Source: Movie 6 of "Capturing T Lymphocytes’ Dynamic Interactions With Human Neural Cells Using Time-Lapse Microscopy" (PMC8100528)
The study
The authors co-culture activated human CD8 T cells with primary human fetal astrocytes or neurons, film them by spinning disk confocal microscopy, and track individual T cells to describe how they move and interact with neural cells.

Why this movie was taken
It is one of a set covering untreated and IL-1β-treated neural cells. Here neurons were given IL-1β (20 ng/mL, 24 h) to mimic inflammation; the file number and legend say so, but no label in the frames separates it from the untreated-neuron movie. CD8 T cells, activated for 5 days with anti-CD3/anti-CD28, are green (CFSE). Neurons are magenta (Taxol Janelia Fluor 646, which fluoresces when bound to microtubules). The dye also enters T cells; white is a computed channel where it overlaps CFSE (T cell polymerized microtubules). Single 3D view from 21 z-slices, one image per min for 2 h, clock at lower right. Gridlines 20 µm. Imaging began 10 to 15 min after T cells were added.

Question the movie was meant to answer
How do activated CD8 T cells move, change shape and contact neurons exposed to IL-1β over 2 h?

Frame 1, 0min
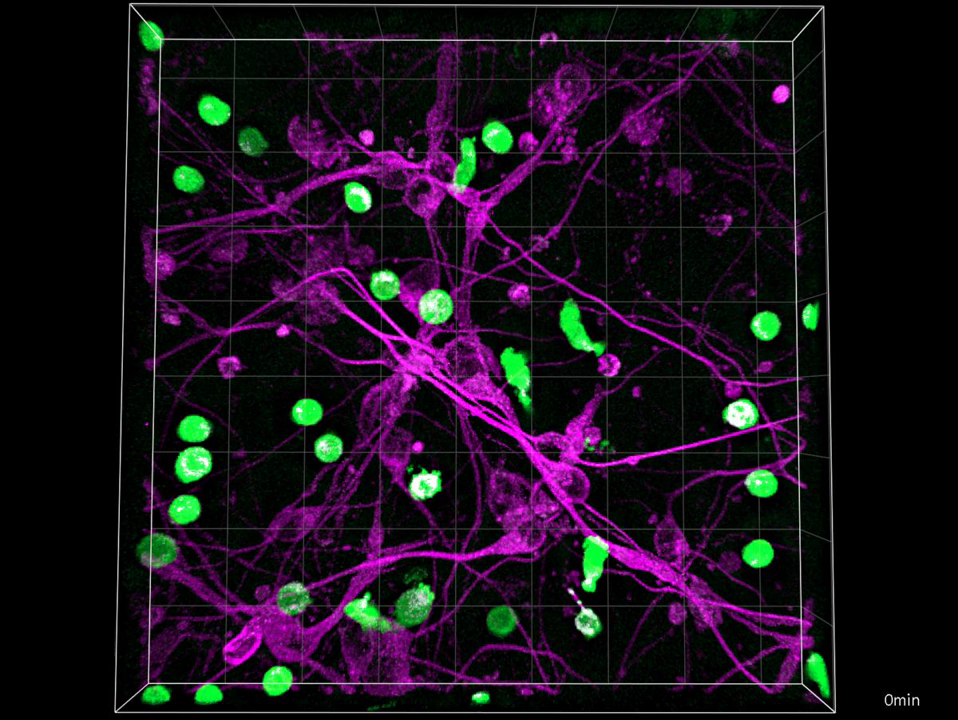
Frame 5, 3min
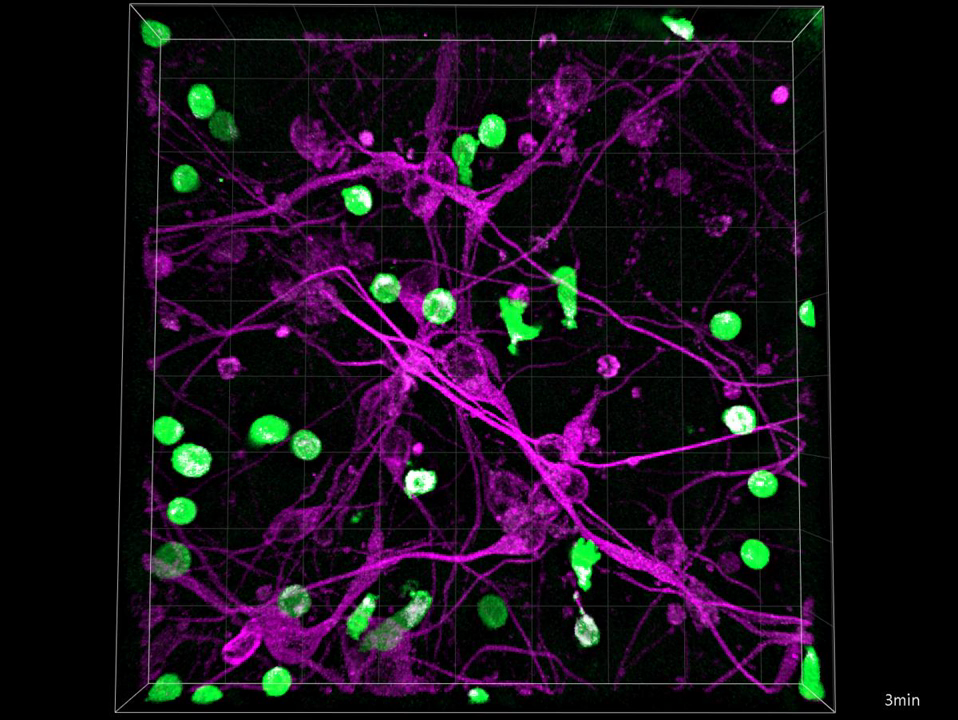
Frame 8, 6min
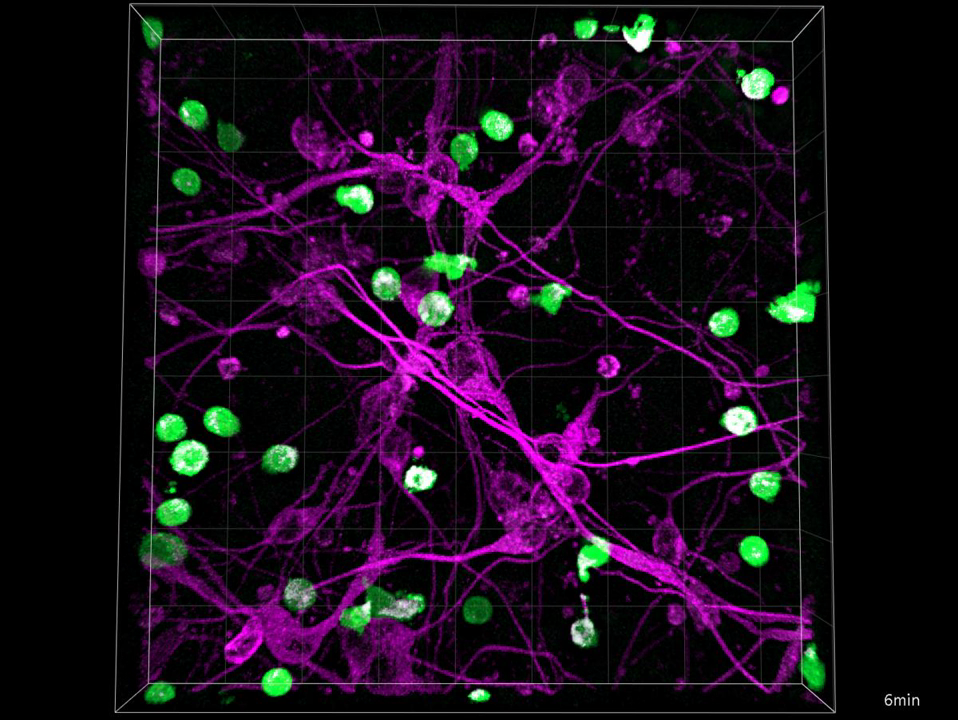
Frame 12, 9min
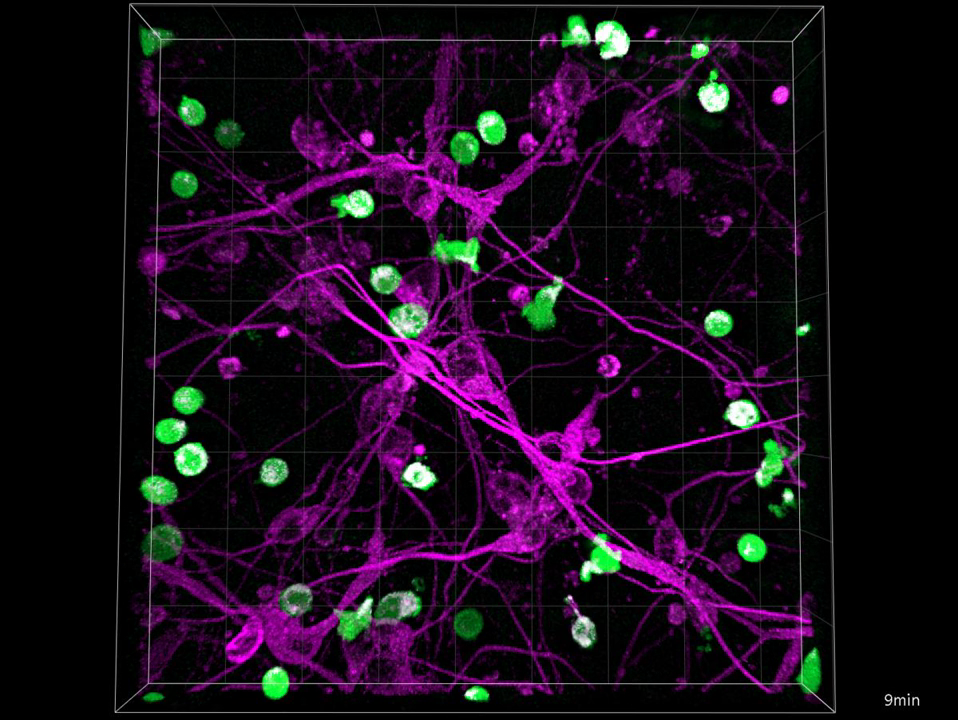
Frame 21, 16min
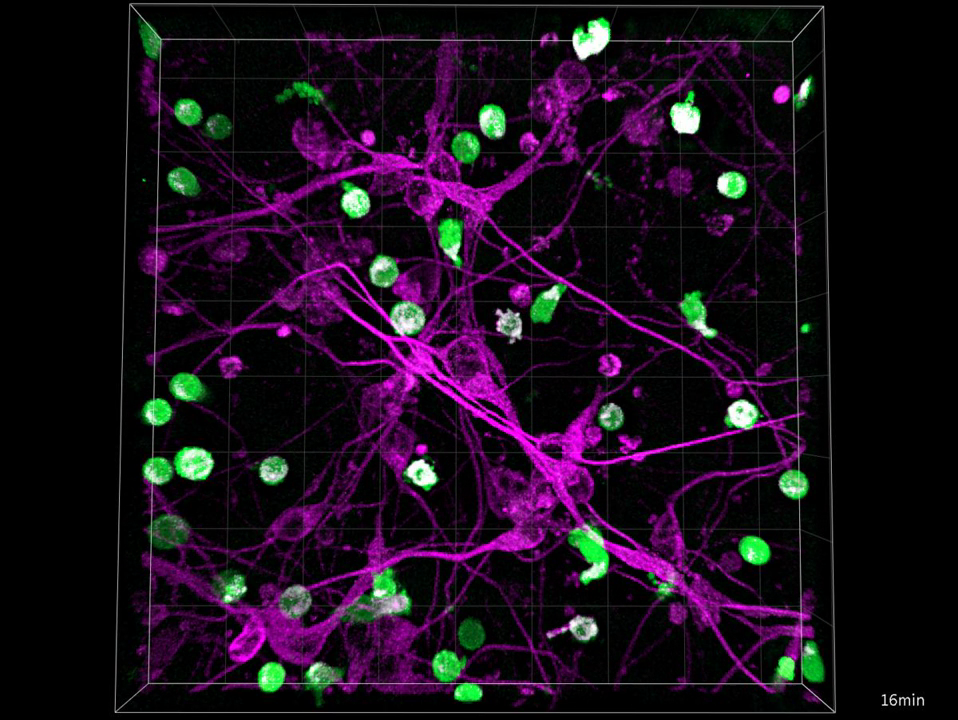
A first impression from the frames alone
A stiff, beaded, Taxol-rich and CFSE-poor rod is carried by one T cell. Seen: a straight rod with a terminal knob swings around the cell body, often leads its displacement, disappears and reappears, and a similar rod is visible beside this group near 92, 106 and 115 to 120 min. It is more Taxol-rich and less CFSE-rich than its cell. A trailing tether is unlikely because it often points forward. Inference: candidates are a neurite fragment torn off and carried by the T cell, a leftover division bridge and midbody (activated T cells proliferate), or a Taxol-stabilised microtubule protrusion. A carried neurite piece would be a direct mark of T cell damage or sampling of neurons.

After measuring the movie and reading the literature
T cell carries a stiff two-beaded microtubule rod
One T cell in one movie carries a straight, microtubule-rich stalk about 6 µm long, with a bead near its base and a knob at its tip, for almost the whole two hours; what the stalk is was not tested, but it looks more like a part of the T cell than a piece torn from a neuron.

What the rod is could not be tested: no marker separates division bridge, T cell protrusion and neurite, and no division, sister cell or capture was seen. What can be shown is its form and behaviour, in 1 cell of 1 movie.

That cell carries the rod at 0 min and can be followed by eye to about frame 137, with short gaps where the rod is hidden or foreshortened. A rod at frames 141-151 is most simply the same one, as is the second rod reported late in the movie.

The rod moves like a solid part of the cell. In the 61 of 117 images with a clear in-plane view, the distance from cell centre to tip stays near 38 px, about 10 µm, of which about 6 µm is free rod. This selection leaves out foreshortened views. The rod's line misses the cell centre on the same side in 48 of 51 frames, so rod and body seem to turn together. Over three images it leads in 69% of displacements, but over one image in only 51%.

Two spots, near the base and at the tip, contain CFSE. The shaft between is bright for Taxol, with green about 2.5-3 times that of equally bright neurites, although blur from the beads could explain this. The carrier is fairly small and among the richest in Taxol signal. The reported CFSE poverty is weak: 5 of 23 other cells are dimmer at the start, but 14 of 28 by frame 88.

I infer that the rod belongs to the T cell (about 80%). A retained division bridge is the best single guess (45%): activated T cells divide rapidly and Taxol dye stays in the medium; bridges are 1-3 µm thick and one daughter can keep the midbody. Against it, long-lived bridges in suspended fibroblasts lost their dense microtubules, and CFSE was added after activation, so dimness does not show division. A Taxol-stabilised protrusion (35%) is close behind, though known microtentacles are shorter and more numerous. A carried neurite fragment is disfavoured, not excluded.

No rod was found in the one other Taxol movie, by a detector with many false hits and partial eye review. The astrocyte movies lack Taxol. Nothing can be said about IL-1β.

The source passages, Fig. 1 and supplement text do not mention the rod; Figs 2-6 were not opened. Nearest known is midbody inheritance; what is left is one more, unproven, example on a T cell.

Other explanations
(1) Microtubule-filled protrusion of the T cell, Taxol-stabilised, about 35%. For: CFSE beads, faint CFSE in the shaft, strong Taxol label in this cell; stabilising drugs reduce microtentacle dynamics in detached tumour cells. Against: full length at 0 min; single, where microtentacles average 6-12 per cell and 1.0-1.4 µm in that study, which also found no size change after 15 min of paclitaxel; not seen on other Taxol-labelled T cells.
(2) Neurite fragment stuck to or carried by the T cell, about 12%. For: shaft brightness and width resemble neurites, and the shaft's weak green could be blur. Against: CFSE at both ends; shaft green about 2.5-3 times that of equally bright neurites; no capture seen; end-on anchorage from the first frame.
(3) Late apoptotic spike or debris, about 3%: the cell does not fragment while it can be followed; viability not measured.
(4) Artefact (static neurite behind the cell, duplicates, drift), below 1%: the rod moves with the cell over dark background.
The remaining 4-5% is none of these.

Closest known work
Nearest, PMC6174351 (opened, passages): review of bridges 1-3 µm thick and midbody inheritance by one daughter. Same: a microtubule bundle kept by one cell. Left as new: an external, rigid, two-beaded rod on a human CD8 T cell for about 2 h, in 1 cell of unproven origin.
PMC5823655 (opened, passages): non-adherent human fibroblasts hold unresolved bridges for more than 3 h and later part by traction. Same: long-lived bridge. Differs: two daughters still joined, and dense microtubules are lost.
PMC8834106 (opened, passages): tumour-cell microtentacles, less dynamic under stabilising drugs. Differs: cell type, number, length.
PMC2586653 (opened, passages): Jurkat T cells in 1 µM Taxol change centrosome position; no protruding rod in the passages read.
PMC7994562 (abstract only): midbody remnants inherited, secreted and taken up by neighbours.
Neurite damage by CD8 T cells is remembered only; a check returned no matching paper.

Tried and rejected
The first automatic tracker lost the cell from frame 26 and was discarded. A check returned no output and was rerun on a crop. The angle/tip detector fails when the rod is foreshortened or overlaps other cells and differs from hand-marked angles by up to about 15 degrees, so only strict frames were used. The moving-rod detector gives many false hits on drifting neurites, so absence elsewhere rests partly on eye review. A first CFSE/size comparison picked the wrong cell and was replaced by a check. Six literature searches plus a check gave no T cell with a carried midbody rod or neurite piece.

